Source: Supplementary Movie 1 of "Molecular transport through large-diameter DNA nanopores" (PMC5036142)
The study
The authors build DNA origami structures meant to act as membrane channels and test how they interact with lipid membranes. The one used here, the T pore, is a flat double-layered DNA plate carrying hydrophobic tocopherol groups, with a hollow stem 27 nm long and a nominal opening of about 4 nm.

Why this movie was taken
It is a dye assay on one giant unilamellar vesicle, a cell-free lipid sphere (90% Egg PC or POPC, 10% biotinylated lipid) fixed to a coated chamber surface. The vesicle starts with buffer only inside. The solution outside contains the red dye Atto 633, which does not cross an intact lipid bilayer by itself. T pores are added to the outside at time 0. Single-channel confocal images at room temperature; red is Atto 633 fluorescence, and the DNA pores are not shown in a separate colour. The printed clock runs from 00:05 to 06:00, read as hours:minutes (about 5 min per frame, 72 frames), since the paper describes monitoring for several hours. Scale bar 10 µm.

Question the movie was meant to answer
How does Atto 633 fluorescence inside the vesicle compare with that outside over time after T pores are added, and does the vesicle itself change?

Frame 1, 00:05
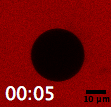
The lipid bilayer of this giant vesicle is holding back Atto 633 five minutes after T pores were added: the lumen is nearly black while the bath around it glows evenly. The system has no cell machinery, only a closed bilayer about 27 µm across, tethered to the chamber through its biotinylated lipids, enclosing roughly 10 pL of buffer. The oily core of the bilayer is a barrier to the dye, so without a water-filled path the concentration difference should persist.

The T pore is designed to supply that path. Its tocopherols should anchor the DNA plate to the outer leaflet while the charged stem is pushed through the hydrophobic core, an energetically costly step, so binding need not mean insertion. An open 4 nm lumen would be wide enough for this small dye, which would then diffuse down its gradient until inside and outside match. Lumen brightness therefore reports accumulated permeability; the pores themselves cannot be seen.

At this point the vesicle is round, with a smooth, unbroken boundary and no local plume of dye inside, so the membrane has no gross rupture. Either few or no pores conduct yet, or too little dye has entered so far to detect in such a large volume.

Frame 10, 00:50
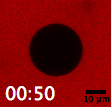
The bilayer is still excluding nearly all Atto 633 after 50 minutes with T pores. The lumen has crept only from about 6% to about 8% of the bath level. The bath itself brightened by roughly 8%, which accounts for only part of that lift.

This near-silence limits how many channels can be conducting. By a rough diffusion estimate, one open stem 4 nm wide and 27 nm long would need about 15 hours to equilibrate a 10 pL vesicle, adding about 5% in this interval, or less if the walls hinder the dye. The creep could therefore be one hindered pore or a slow leak, but background light could also produce it. Ten or more pores open throughout should have brightened the lumen visibly. Probably most T pores are still arriving, are bound without their stems inserted, or are inserted but blocked; this channel cannot distinguish these.

The vesicle remains round and about 26 µm across, shifting a few micrometres, so there is no sign of bursting, shrinkage or detergent-like damage from the tocopherol-bearing plates. Small dark bodies pass through the bath at 00:10 and 00:40; they are probably other vesicles that also exclude the dye.

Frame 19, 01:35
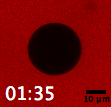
The bilayer remains nearly sealed to Atto 633 at 95 minutes, but the lumen keeps creeping up, from about 8% to about 9% of an essentially steady bath. The rise is small and smooth. It could be slow dye entry or a growing out-of-focus background, and this recording cannot tell them apart.

The longer wait tightens the limit on conducting pores. By the same rough estimate, one unobstructed stem open since time 0 would by now have brought the lumen to about 10% of the bath, and three or four to roughly 25–35%. The total lift since the start is only about 3%, so at most one pore, probably a hindered one, has conducted for long, or any others opened very recently. The slow step is therefore probably getting an open stem across the bilayer, rather than dye diffusing through it.

The vesicle stays round and about 26 µm across, which argues against marked swelling, shrinkage or loss of membrane. Its position shifts by up to about 6 µm around 01:10 to 01:25. A blurred dark body nearby, probably another dye-free vesicle out of focus, moves partly in step with it, so some of this is probably chamber or stage drift. A small bright spot touches the membrane at 01:30 and leaves, with no inflow.

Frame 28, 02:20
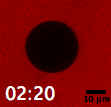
The bilayer still keeps most Atto 633 out at 2 h 20 min. The lumen has edged from about 9% to about 10% of the bath, partly because the bath itself dimmed by about 6%, so little new dye need have entered. Forty-five more minutes without clear filling make sustained conduction by several pores unlikely. By the same rough estimate, one unobstructed pore open since time 0 would now have delivered about 10–15% of the bath level, against a total lift of about 4%, so a single slow or partly blocked channel remains possible.

A bright clump appeared just outside the membrane at 01:50 and was gone five minutes later. It was probably a drifting dye-rich aggregate of lipid or DNA, but its identity is unknown. No filling followed, so its passage did not breach the bilayer.

The vesicle remains round and about 26 µm across, so the membrane appears intact and insertion of open stems is still probably the limiting step. After 01:45 it stays put to within about a micrometre, unlike the earlier shifts. It may have settled or become more firmly tethered, or drift of the chamber may simply have stopped.

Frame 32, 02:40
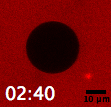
The bilayer is still holding back Atto 633 at 2 h 40 min, with no clear change in its permeability over these 20 minutes. The lumen stays at about 10% of a steady bath, continuing the slow creep by less than half a percent. Even a newly opened single pore would add only a percent or two in this time, so this signal cannot rule one out. It does show that no large group of channels had opened by this point.

Another bright body, about 10 µm from the membrane, appears in the bath at 02:40. It is probably a dye-rich aggregate of lipid or DNA, like the earlier one, drifting through the focal plane. It is not touching the vesicle here, so nothing ties it to pore insertion.

The membrane remains round and about 26 µm across, shifting by less than a micrometre, which gives no sign of lipid loss or osmotic stress. Getting open stems across the bilayer still looks like the limiting step.

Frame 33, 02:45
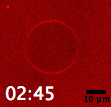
The bilayer's barrier to Atto 633 failed abruptly between 02:40 and 02:45. The lumen went from about 10% to about 92% of the bath brightness, evenly throughout, after more than two and a half hours of only a faint creep.

By the same rough diffusion estimate, this would take several hundred open T pores or more, or a lipid hole about 0.1 µm across held open throughout, wider if it closed sooner. Size selectivity helps separate these. In the paper's companion recording of this same vesicle, a bulkier sugar-linked dye reads only about 9% of its bath at 02:45, up from about 3%, and some of that rise may be spill-over from Atto 633. This favours many narrow paths, such as T pore stems opening together, over one wide hole, although a brief hole would also admit a slowly diffusing dye less. With a larger DNA pore, filling within one 10-minute frame with the membrane intact was likewise taken as entry through pores (PMC6906287). A long wait followed by a burst points to cooperative opening rather than independent single insertions, but what opened the paths is not visible.

The vesicle survived, still round and about 26 µm across. Its membrane now stands out as a faint rim brighter than the bath, suggesting some dye associates with the lipid or bound DNA, though the dark lumen may have masked this before.

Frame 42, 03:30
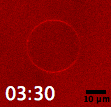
The vesicle finishes filling and then begins to lose lumenal signal. Atto 633 reaches about 99% of the bath by 02:50, so the membrane stayed very leaky after 02:45: closing the last gap that fast again needs hundreds of open stems or an equivalent opening. The companion recording still shows the bulkier dye largely excluded, which fits narrow paths.

After 02:50 the lumen slips smoothly to about 96% by 03:30 while the bath holds steady. Diffusion cannot carry dye out toward a bath at least as concentrated, so trapped dye is probably being bleached by the repeated imaging and replaced too slowly. If so, most of the paths had already closed. That would be unexpected for inserted T pores, which conducted without spontaneous gating in other measurements (PMC13261789). They may have left the membrane or become blocked, or the opening may have been a different defect. The loss is still small, so an optical cause remains possible.

The bilayer remains round and about 26 µm across, so it bore the leak without collapsing. Its rim persists, supporting some dye association with lipid or bound DNA; its brighter opposite arcs may reflect dye orientation under polarized excitation rather than pore clustering. A bright aggregate touches the same side of the outer membrane at 02:50 and 03:15 and is gone by 03:25, with no visible deformation.

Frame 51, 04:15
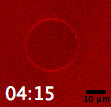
The vesicle keeps losing lumenal Atto 633 relative to the bath. From 03:30 to 04:15 the lumen falls smoothly from about 96% to about 92% of a nearly steady bath, evenly from centre to edge.

The steadiness of this fall adds something. If the hundreds of open stems needed for the fast filling were still conducting, bath dye should have erased such a deficit within minutes. Instead the gap widens at about 5% per hour, which fits a largely resealed bilayer whose trapped dye is slowly bleached. A few open pores could persist, because each would take many hours to refill the lumen. A focus change is less likely, because the vesicle's diameter does not shrink, but it cannot be excluded.

Faint specks appear in the lumen, clearest at 04:05. They are brief but stand a little above the noise. They may be lipid or membrane fragments already inside that took up dye, rather than particles that entered, because the companion recording gives no sign of a wide hole. The membrane remains round and about 26 µm across, with its dye-marked rim intact, so the earlier failure has not led to progressive breakdown.

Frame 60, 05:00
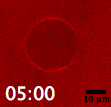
The vesicle takes up no further Atto 633 from 04:15 to 05:00, and its lumen goes on losing signal: it falls from about 92% to about 88% of a steady bath. The rate is close to that of the previous hour, and its direction matters, because dye diffusing through open pores should close the gap. A largely resealed bilayer would fit, with repeated imaging slowly bleaching trapped dye that the bath cannot quickly replace. Many open T pores are therefore unlikely to remain, unless the deficit is optical.

Distinct bright specks lie within the lumen's outline at 04:20, 04:30 and 04:40, each gone by the next frame. They are more convincing than the faint ones earlier and recur, so they are probably small bodies moving in and out of the focal plane inside the vesicle. They could be lipid material already inside that picked up dye, or DNA or lipid aggregates that entered. Brief spots on the rim are probably adsorbed aggregates. The membrane stays round and about 26 µm across.

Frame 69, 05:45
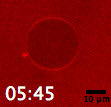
The vesicle is probably resealed and still slowly losing lumenal Atto 633 signal: the inside now reads about 85% of the bath, against 88% at 05:00, while the bath holds steady. The change is gradual but continues the earlier fall without levelling off, and the unchanged diameter of about 26 µm makes a large focus shift less likely.

Diffusion through pores cannot push dye out toward the more concentrated side, so bleaching of trapped dye remains the likeliest cause. By the same rough estimate, hundreds of open T pores would replace bleached dye within minutes. If the deficit is real rather than optical, at most a handful of unobstructed pores still conduct. Whatever opened at 02:45 was then transient, but this does not show what triggered it or whether T pores formed the paths.

Dye-rich aggregates touch the outer membrane at separate sites at 05:30, 05:35 and 05:45, the last being brightest. They may be lipid or DNA; they cause no visible inflow or deformation, and the bilayer stays round.

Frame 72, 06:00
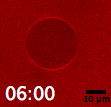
The vesicle ends the six hours filled but not matched to the bath, and it shows no sign of refilling in the last 15 minutes. Lumenal Atto 633 slips about another percent, to about 84% of a steady bath, in line with the earlier rate. A slowly growing deficit fits a largely resealed bilayer with trapped dye bleaching.

The aggregate at the membrane left by 05:50, and smaller spots on the rim at 05:50 and 05:55 were also brief, so these contacts are weak and harmless here. The bilayer remains round and about 26 µm across, with its dye-marked rim.

Overall, the membrane let in at most a trace of dye for over two and a half hours, filled almost completely within five to ten minutes, and survived. The bulkier dye outside the same vesicle stayed largely excluded in the companion recording, which supports narrow paths such as T pores over a wide tear. Attributing the opening to them would still need vesicles without pores and repeats.

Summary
A closed lipid bilayer, about 26 µm across, separates dye-free buffer from a bath of Atto 633. Dye can enter only through a water-filled path, such as an inserted T pore stem or a lipid hole, so lumen brightness reports accumulated leakage. From 00:05 to 02:40 the bilayer excluded nearly all dye; the lumen crept from about 6% to 10% of the bath, at most about one pore's worth of entry and perhaps only background. Between 02:40 and 02:45 the barrier failed: the lumen reached about 92% of the bath, then about 99% by 02:50. By a rough estimate, this needs several hundred open stems or an equivalent lipid hole. The vesicle survived, round and nearly unchanged in size, with a dye-marked rim. After 02:50 the lumen fell steadily, to about 92% by 04:15 and 84% by 06:00, while the bath held steady. This probably reflects resealing plus bleaching of trapped dye, though an optical cause remains possible. The T pores themselves were never visible.

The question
The movie answers the question clearly for dye and vesicle shape, but only partly for mechanism. Lumenal Atto 633 stayed near a tenth of the bath or less through 02:40 (frames 00:05 and 02:20), essentially matched the bath by 02:50, and then dropped slowly to about 84% (05:00 and 06:00). The vesicle stayed round, about 26 µm across, and shifted a few micrometres, mostly before 01:45; the visible change was its bright rim after filling. Five-minute sampling missed the entry itself. A companion recording of this vesicle shows a bulkier sugar-linked dye still largely excluded after Atto 633 had entered, which supports narrow, size-selective paths. One vesicle, without a pore-free control or pore label, still cannot prove that T pores caused the leak or that channels stayed open.

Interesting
1. Filling was abrupt after a long delay. Many T pores opening together fits both the speed and the size selectivity in the companion recording. A brief lipid hole is less likely but not excluded, because a bulky dye also diffuses slowly. I am confident of the jump, moderately confident that the paths were narrow, and unsure of the trigger. Second-scale imaging with labelled T pores, a graded series of dextrans, and controls with no pores or stemless plates would help separate these.

2. The filled lumen lost signal relative to the bath for three hours, at about 5% per hour. Resealing with bleaching of trapped dye could explain this. It is not inevitable in this assay: in another of the paper's recordings, using biotin–streptavidin bridges, one filled vesicle matched its bath for over four hours, while a smaller neighbour slowly lost signal. The trend is certain and its cause moderately so. Closure would be unexpected for T pores, which conducted without spontaneous gating in other measurements (PMC13261789). Bleaching the lumen and timing recovery, varying laser exposure, and adding a second dye after filling would test whether the membrane is still open.

3. The membrane rim became visible only once the lumen filled. Dye may bind the lipid or DNA, perhaps on both faces after entry, or earlier binding may have been hidden by the dark lumen. The rim is certain; its origin is not. Vesicles preloaded with dye, with and without T pores, would test this, and rotating the excitation polarization would show whether the brighter arcs reflect dye orientation.

